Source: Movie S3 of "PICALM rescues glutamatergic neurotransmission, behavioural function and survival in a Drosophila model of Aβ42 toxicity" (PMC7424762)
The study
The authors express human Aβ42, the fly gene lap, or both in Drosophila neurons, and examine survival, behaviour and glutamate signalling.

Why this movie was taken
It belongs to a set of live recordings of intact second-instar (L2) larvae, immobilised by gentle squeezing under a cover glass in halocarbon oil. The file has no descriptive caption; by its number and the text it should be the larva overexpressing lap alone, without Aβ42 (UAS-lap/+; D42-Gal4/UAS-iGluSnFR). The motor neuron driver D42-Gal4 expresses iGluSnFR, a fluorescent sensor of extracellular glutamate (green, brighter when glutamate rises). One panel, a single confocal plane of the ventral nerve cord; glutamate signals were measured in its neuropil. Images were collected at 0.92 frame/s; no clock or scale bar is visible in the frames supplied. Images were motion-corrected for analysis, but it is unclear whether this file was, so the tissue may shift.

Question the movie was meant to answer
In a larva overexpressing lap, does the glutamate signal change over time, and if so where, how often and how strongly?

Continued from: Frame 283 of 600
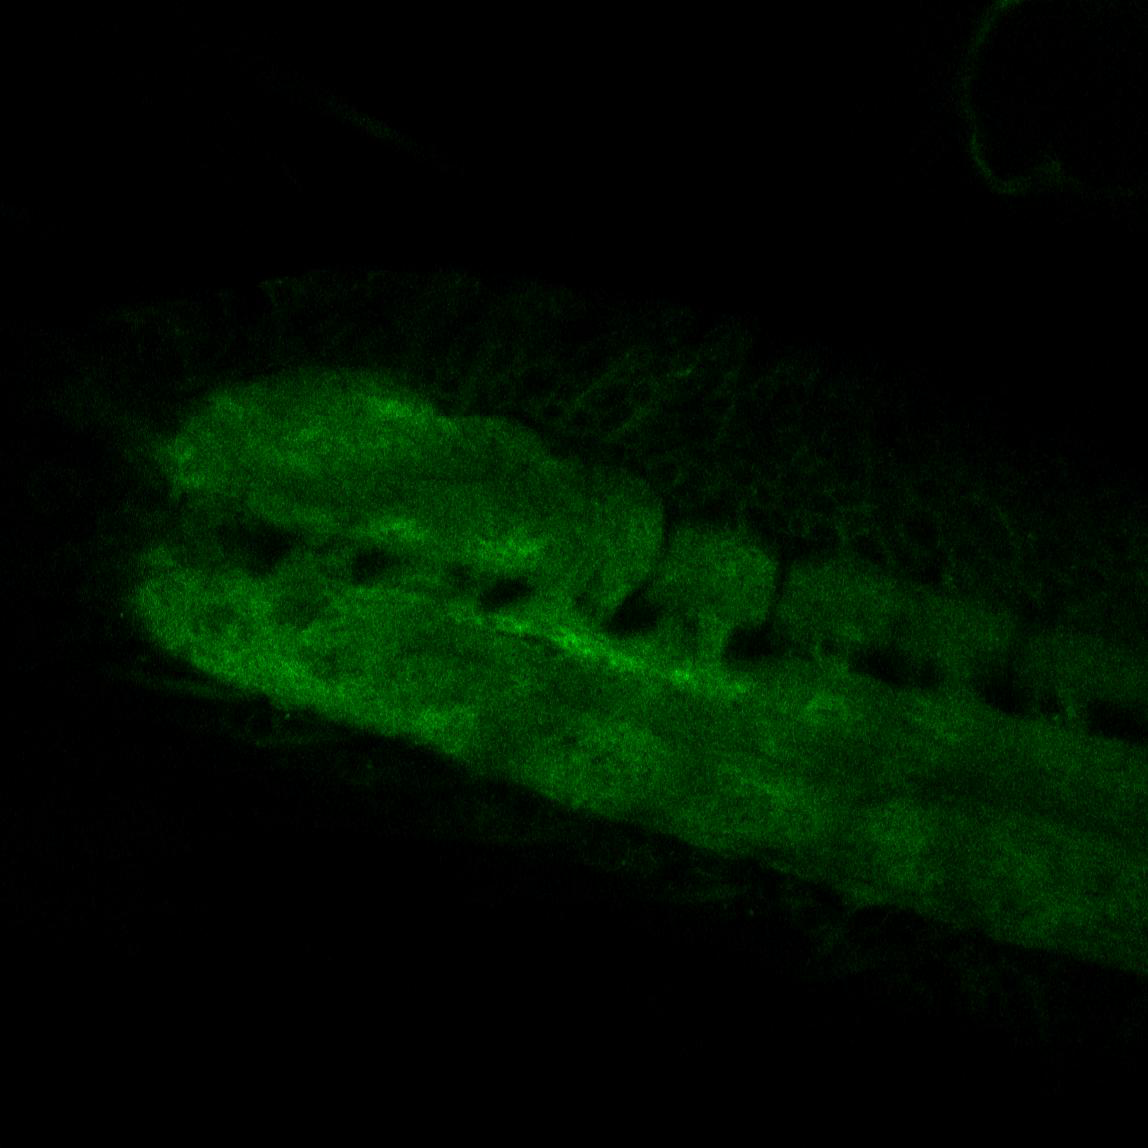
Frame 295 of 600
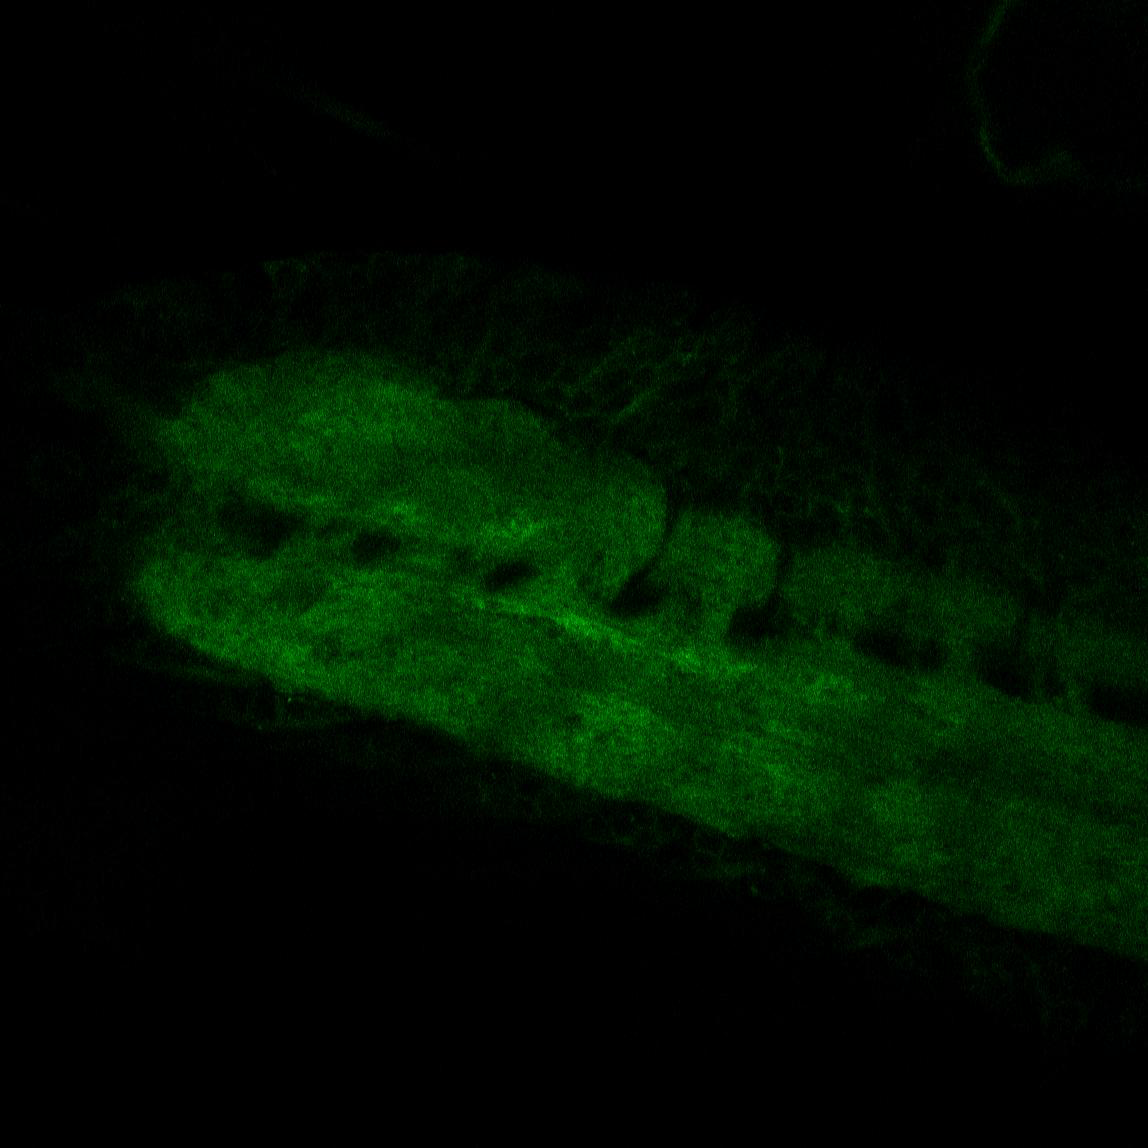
Glutamate release now moves forward from segment to segment in both halves of the neuropil, as in the earlier forward waves. The posterior lateral patches peak first, within about a second. Over the next 4 to 5 seconds the brightening passes along the lateral neuropil in both halves, and about 10 seconds into the interval the segments in front of it are brightest while the tip has faded. The strongest patches rise by about 40%. Beyond these segments the signal rises only weakly, by about 10%, so the wave seems to fade sooner here than its predecessors did.

The whole cord drifts slowly sideways from midway through the handover, but gaps and both neuropil edges move by the same amount. A uniform drift cannot make brightness travel, so tilt is a poor explanation, although it may weaken the most anterior stages. The midline fibre also brightens modestly as the wave passes beside it and fades afterwards, so its neurites may sense glutamate too.

The previous rise was therefore the start of this wave, not a purely posterior bout. Successive segmental interneurons are probably releasing glutamate onto motor dendrites in a forward-crawling sequence, with glial uptake clearing it behind. Without a control, lap's contribution remains open.

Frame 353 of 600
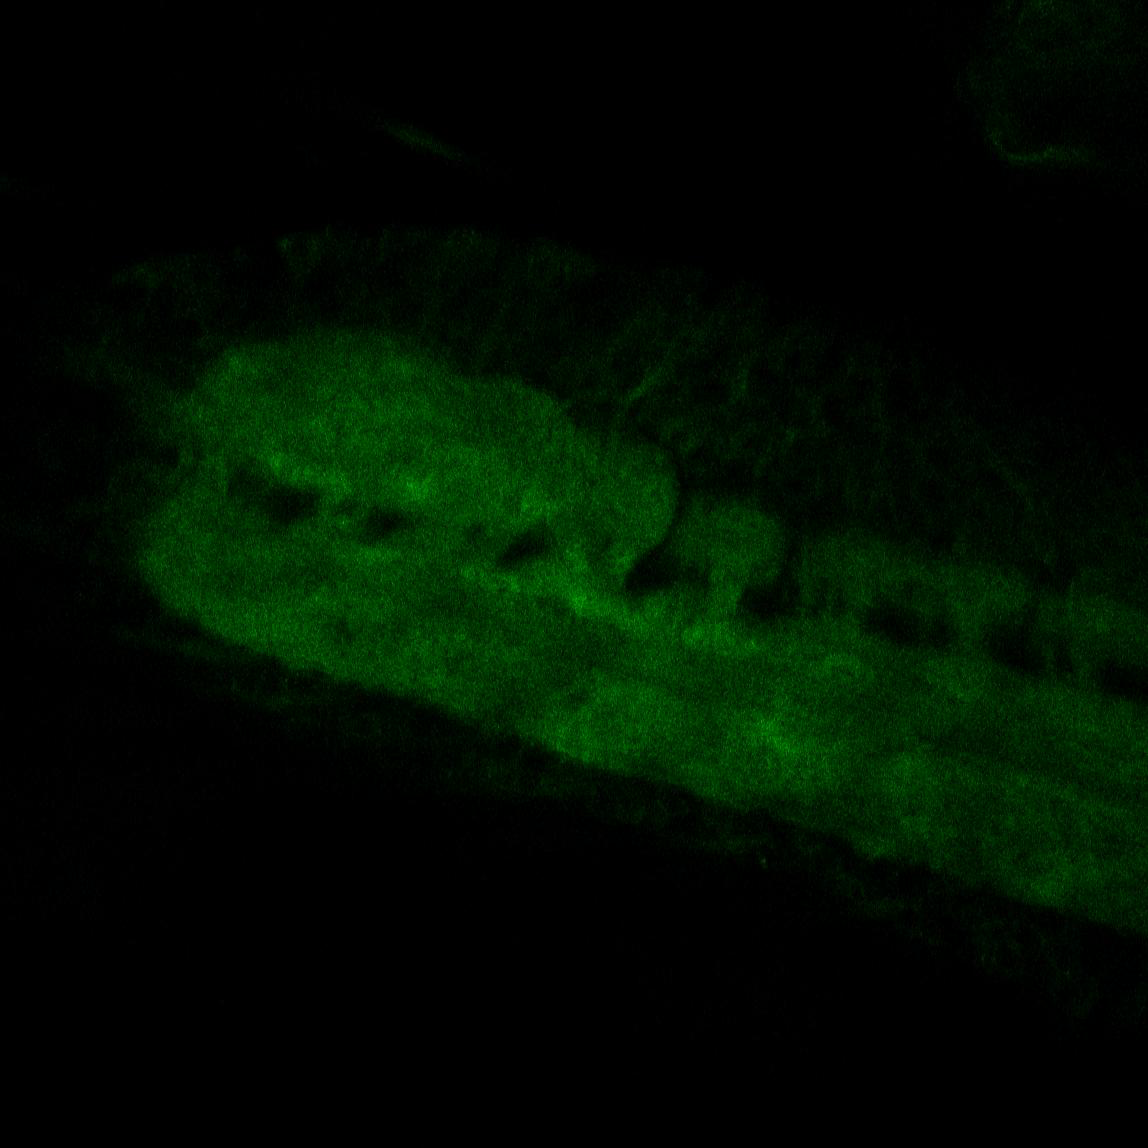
Glutamate surges three times around the posterior D42 neurites in this minute, so release recurs in bouts rather than staying raised. The first, about 16 s in, is the strongest posterior bout so far: lateral neuropil near the tip rises by about 40% in one half and 20% in the other, and takes roughly 8 s to decay. The next two come about 43 and 55 s in, each near 25% in one half and 10% in the other and lasting a few seconds, with a smaller rebound about 5 s after the last. None passes into the middle segments as a wave. Posterior interneurons on both sides are probably firing together, with glia clearing the glutamate between bouts.

The midline fibre brightens with each bout, while cortex and middle segments change little. A general change of focus is therefore a weak explanation, and the fibre's neurites may sense glutamate as well.

During the first part of the interval the cord slides steadily and settles in a new position, and the strip beside the gap nearest the tip returns after it, as expected of neurites entering the plane. The more anterior patch that stands out in one half at the end is bright between bouts too, so it need not be a wave stage.

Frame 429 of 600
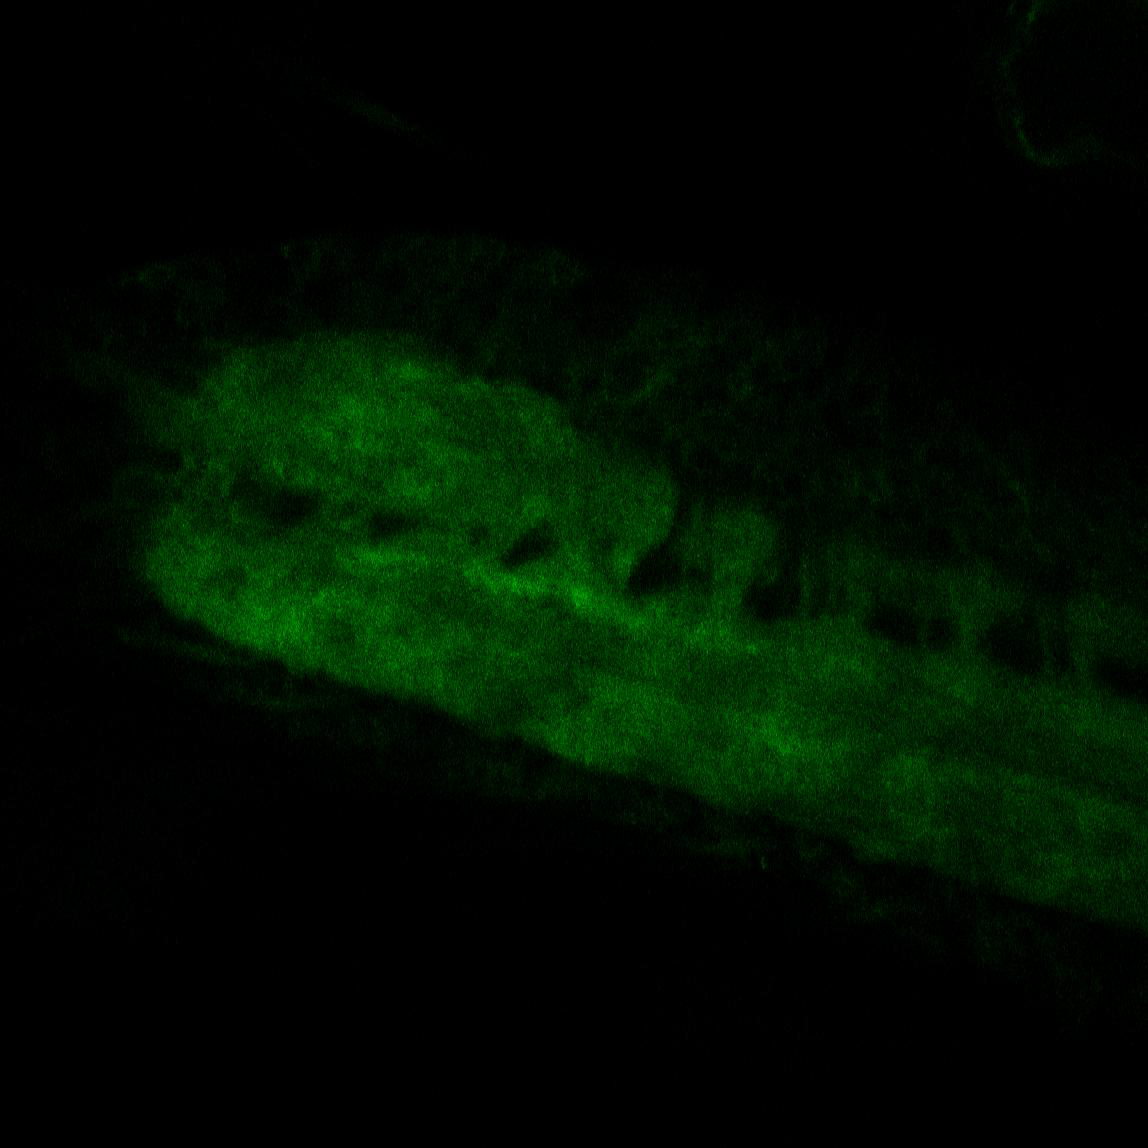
Glutamate around the posterior D42 neurites rises and falls about every 12 to 17 seconds now, a faster rhythm than in the first minutes. Lateral patches near the tip peak in both halves about 13, 26, 38 and 55 s in, each time by roughly 30 to 35% in one half and 13 to 19% in the other, for about 5 to 6 s. A weaker bout, almost confined to one half, follows at about 67 s, and another is rising at the end. The same lateral sites brighten each time, so the same posterior synapses are probably recruited repeatedly.

Between bouts the signal returns to nearly the same low level, which fits release that stops and glial uptake that keeps pace. The midline fibre strengthens with each bout, but cortex and forward neuropil stay near their level, so focus alone does not explain the cycle. The cord is displaced three to four seconds after two of the bouts, which would fit a motor command shared with body-wall muscle, though the other bouts pass without a clear shift.

No wave passes forward: middle segments change by a few percent at most, although their lateral neuropil is still in the plane. The patch standing out further forward in one half is bright at other times too, so it marks dense neurites or steady glutamate rather than wave stages.

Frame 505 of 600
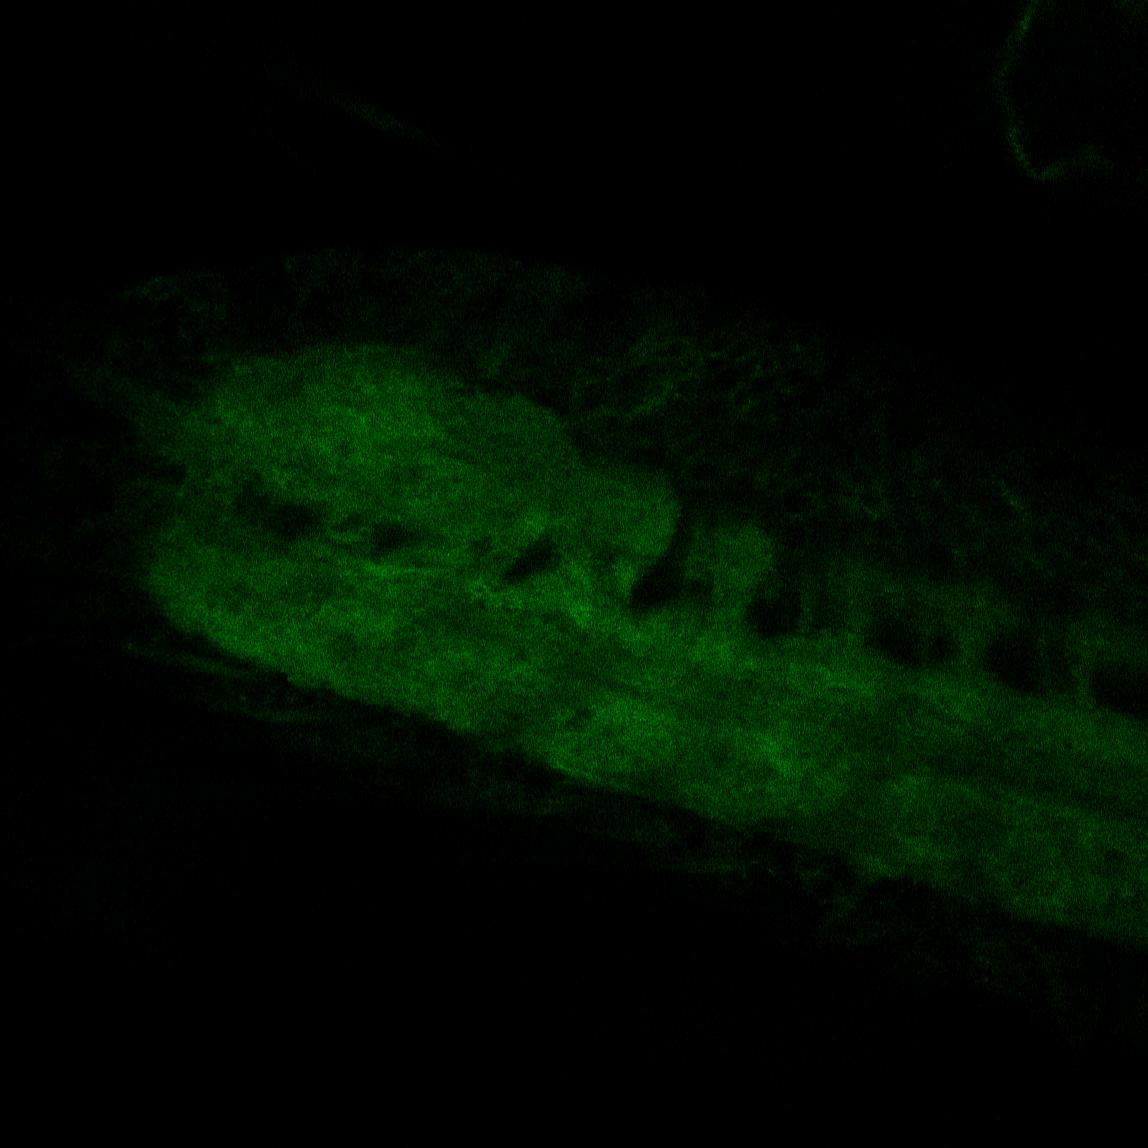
Glutamate keeps surging around the posterior D42 neurites, five times in this interval. The bout already under way peaks within about 3 s, and others follow at roughly 17, 35, 45 and 72 s. Each lifts the lateral neuropil near the tip by about 24 to 37% in one half and 8 to 16% in the other, for about 4 to 6 s, at sites used before. The intervals range from about 10 to 27 s, so the rhythm is irregular, and the longest quiet stretch comes just before the last bout. By the end the tip is dim again.

Cortical level stays unchanged and forward neuropil nearly so through the bouts, so release by posterior interneurons, then glial uptake, explains them better than movement. The midline fibre brightens in every one, which suggests that its sensor also detects glutamate, although a local change of focus could add to it. The cord is displaced during or within about 4 s after three of the bouts, so muscle activity may share their drive.

None of these bouts spreads forward as a wave. The more anterior patch in one half stands out at nearly every moment, including dim ones, so dense neurites or tonic glutamate are likelier there than a late wave stage.

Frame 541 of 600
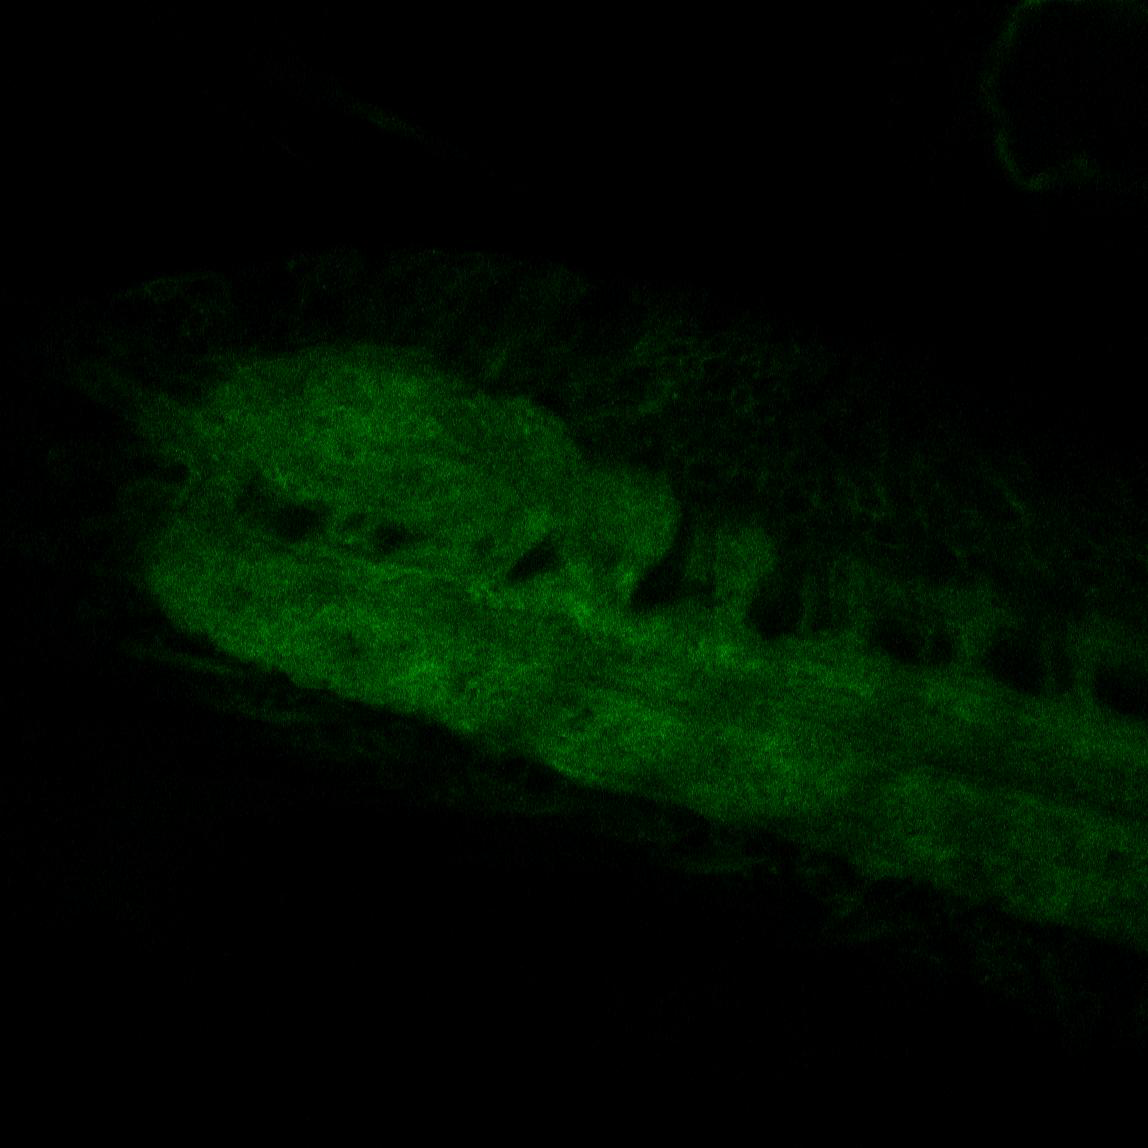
Glutamate surges twice more around the posterior D42 neurites, and the second surge spreads a short way forward. About 10 s into this interval the lateral neuropil near the tip brightens on both sides, by about 30% and 11%, and fades within about 4 s. About 26 s later it brightens again by a similar amount. In one half this second rise peaks at the tip first and one to two seconds later in the neuropil just in front, where it also lasts longer, so at the end the tip has faded while these next patches are still slightly raised. Middle segments stay at their level, so the spread covers only a small part of the path of the earlier full waves.

Posterior interneurons are probably firing nearly together, with a slight forward lag that does not recruit the rest of the cord. Glial uptake would end each bout.

The midline gaps barely move, which argues against sliding. However, the cortex and the strip beside the gap nearest the tip soften at the last step, so a change of depth may exaggerate the lag. The midline fibre strengthens in both surges and weakens afterwards, consistent with a glutamate response or a local change of focus.

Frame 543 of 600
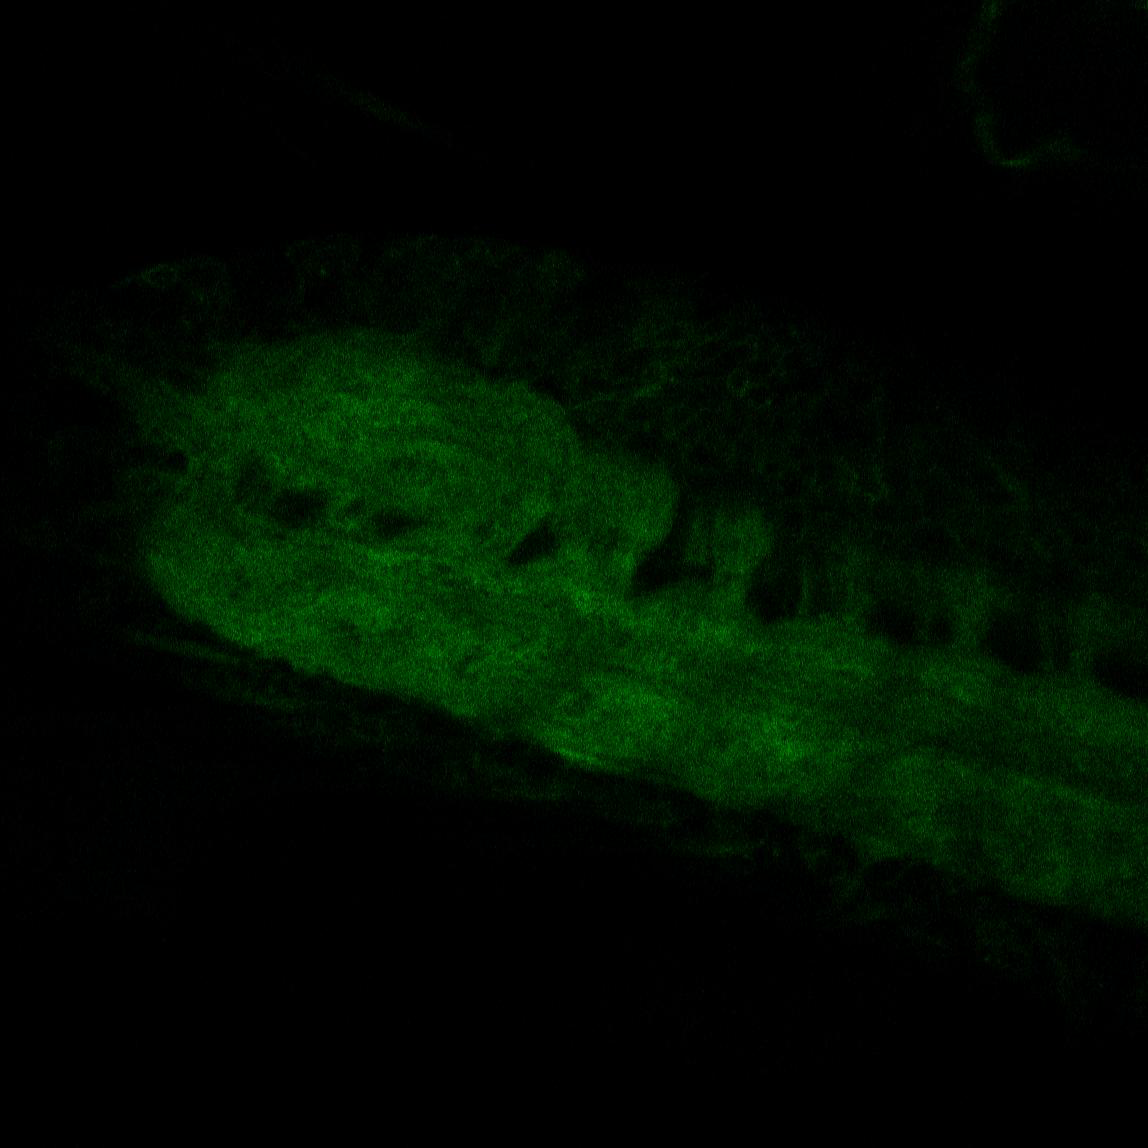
The last posterior glutamate bout is ending, and the larva moves its cord as it does so. The lateral neuropil near the tip, still slightly raised at the start, falls almost to its resting level within these two seconds, and the patches just in front of it fade a little later. No segment further forward takes over, so the short forward spread stops here instead of becoming a wave. Interneuron firing has probably stopped, with glial uptake clearing what remains.

Two patches further forward keep standing out along the same edge, but they stand out between bouts too, so they are probably dense neurites or steady glutamate.

The midline gaps and both neuropil edges slide sideways together. Cortical outlines and the midline fibre blur midway, then sharpen, and curved fibres newly appear in the opposite half, so different neurites have entered the plane and depth may contribute to the patch changes. Movement again follows a posterior bout by a few seconds, consistent with a shared motor program.

